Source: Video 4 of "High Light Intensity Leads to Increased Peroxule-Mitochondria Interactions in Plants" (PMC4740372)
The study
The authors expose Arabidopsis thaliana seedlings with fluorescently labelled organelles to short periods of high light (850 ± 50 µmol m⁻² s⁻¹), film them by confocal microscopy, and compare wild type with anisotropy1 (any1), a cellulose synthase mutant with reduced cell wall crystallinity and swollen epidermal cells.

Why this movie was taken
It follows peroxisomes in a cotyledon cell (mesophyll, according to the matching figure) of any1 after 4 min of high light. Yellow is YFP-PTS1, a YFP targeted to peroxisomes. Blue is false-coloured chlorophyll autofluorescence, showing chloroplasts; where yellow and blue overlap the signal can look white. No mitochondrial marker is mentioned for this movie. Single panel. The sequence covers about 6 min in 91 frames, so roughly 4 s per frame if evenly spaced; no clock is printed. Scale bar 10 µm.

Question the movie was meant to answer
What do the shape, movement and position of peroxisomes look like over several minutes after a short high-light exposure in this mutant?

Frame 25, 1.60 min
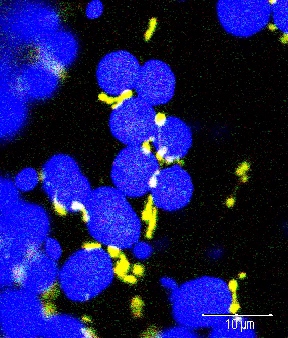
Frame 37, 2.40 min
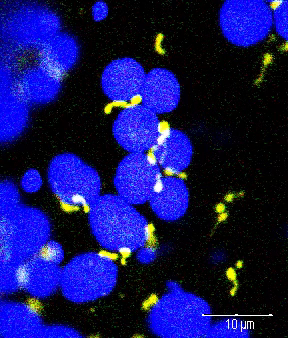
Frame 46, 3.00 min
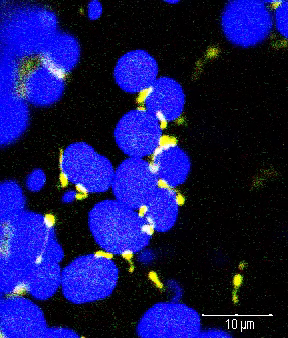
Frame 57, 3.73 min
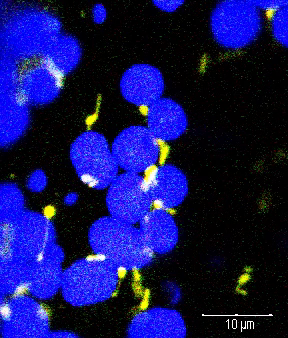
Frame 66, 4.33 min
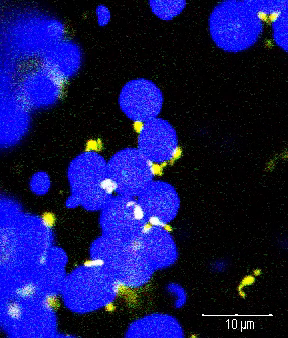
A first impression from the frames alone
Thin extensions often lead the direction of travel, as if the tip pulls the peroxisome body. Seen: peroxisomes entering from the open side carry faint tails on the side facing the chain, and they move that way. If the body at 2.40 min is the one at 2.53 min, it covers about 8 µm in 8 s. Separately, a thread of about 4 µm along a chloroplast flank points ahead before its body slides round to the tip, and later folds back. Known: peroxules are described as stress-induced extensions, and peroxisomes use actin-myosin. Inference: the tip may be a traction site that tows the matrix body, so extension would be part of locomotion as well as a contact-seeking response. The trailing thread at about 5.47 min shows that polarity is not universal.

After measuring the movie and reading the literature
Thin tips sometimes go before moving peroxisomes
In one light-stressed plant cell movie, five of seven followed peroxisomes carried a thin tube at the front for at least part of their travel, but two of the five later broke this pattern, two others were mixed, and what pulls them was not tested.

The towing idea could not be tested here: no actin, ER or myosin is labelled, no drug or mutant was used, and frames are about 4 s apart. The count is also too small to show a general bias. What can be said is that leading threads are real in some peroxisomes.

Of seven isolated tailed peroxisomes that could be followed in this one movie, five carried the thread in front for at least one leg. Three come in from the right at frames 37-48. The first covers 8.2 µm in 8 s with its thread within about 22 degrees of its path in the four scored steps; its frame 38 could not be scored. The third rests on one step and its thread width does not separate from blur. The three drift in a similar direction, so they may share one stream. On the left chloroplast, a body reaches a former tip position about 36 s later, then moves to the apex; chloroplast rotation was not corrected. The fifth reaches out of a gap and then follows its thread.

Much went against the rule. The flank thread later folds without moving the body. The gap peroxisome then trails a thread. A two-headed peroxisome and a small one are mixed. A sign test on five of seven gives p = 0.23. All filtered steps split into 38 leading, 16 trailing and 13 sideways of 67, with link errors and without independence. In movie S5 one peroxisome clearly leaves a chloroplast thread first, seen by eye; S3 and S6 gave no usable travel at the spacing viewed. In low-light S1, round peroxisomes move almost without threads, so a leading tip is not needed for movement.

A likely reading, inferred only, is that a thread is drawn along an actin or ER path and a weakly anchored body follows. Movement with ER or streaming, without traction at the tip, remains open; the paper itself reports movement in tandem with ER tubules.

The source text and Figure 3 show extension, retraction and frequency, but not direction against travel. The closest opened paper describes mammalian peroxisomes moving with the protrusion leading. What is left as new is the same pattern in some peroxisomes of a light-stressed plant cell. A plant review calls peroxule-forming peroxisomes immobile; these travellers differ, though their threads had formed before they came into view. The original peroxule paper was not read.

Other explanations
1) ER remodelling or streaming moves thread and body together, with no traction by the peroxisome's own tip: about 0.3. For: the paper reports peroxule movement in tandem with neighbouring ER tubules; A, B and C share a leftward drift and count nearly as one event. Against: plain carriage predicts no fixed polarity. Not separable here.
2) Chance mixture of leading and trailing threads: about 0.15. For: 16 trailing and 13 sideways of 67 steps, 5 of 7 objects not significant. Against: the longest clean runs lead.
3) Blur, averaging or wrong linking: about 0.05 for the named cases, higher for the census and for C. Against: narrow threads in 7 of 8 profiles and threads longer than the step at frames 39-41.
4) Contact seeking toward chloroplasts: A and B end on the chain, but F pointed into open space at frames 52-57. Compatible with any of the above.

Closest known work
Nearest opened: PMC5888202 (Castro et al. 2018). In COS-7 cells with PEX11β-EGFP, peroxisomes occasionally make directed long-range movements 'with the linear protrusion leading', then become static while the protrusion moves in a tentacle-like way; motor pulling can draw out protrusions, and tethering decides whether the body moves. Same: leading protrusion, anchored or free body. Left as new: the same pattern in some peroxisomes of a plant cell after high light, without overexpressed PEX11 or MIRO1.
PMC7333514 (opened): says plant peroxisomes are immobile while producing peroxules. The travelling A, B and C differ, although their threads were already formed when they came into view, so this is not a direct contradiction.
PMC8990311 (opened): passages on peroxules and pulling give no leading direction.
Not opened, search results only: PMC3721060 (peroxisome and ER imaging) and PMC1802837 (myosin XI tails). Sinclair 2009, the original peroxule paper, was not read; an earlier plant remark cannot be excluded.

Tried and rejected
First census (84 leading, 41 trailing, 15 sideways) rejected, because the brightest end of rod-like peroxisomes flips and mimics forward travel. The stricter census is rough support only; links near chloroplasts are unreliable. Automatic following of F lost it after frame 50, and following of G failed, so positions come from the a check list and the frames. S1 frames are largely interpolated, so no speed was taken. S5 thread direction was not measured. Not run: full-rate body and tip tracks of every object by a blinded scorer, correction for chloroplast rotation, and a lag test of tip against body over all objects.

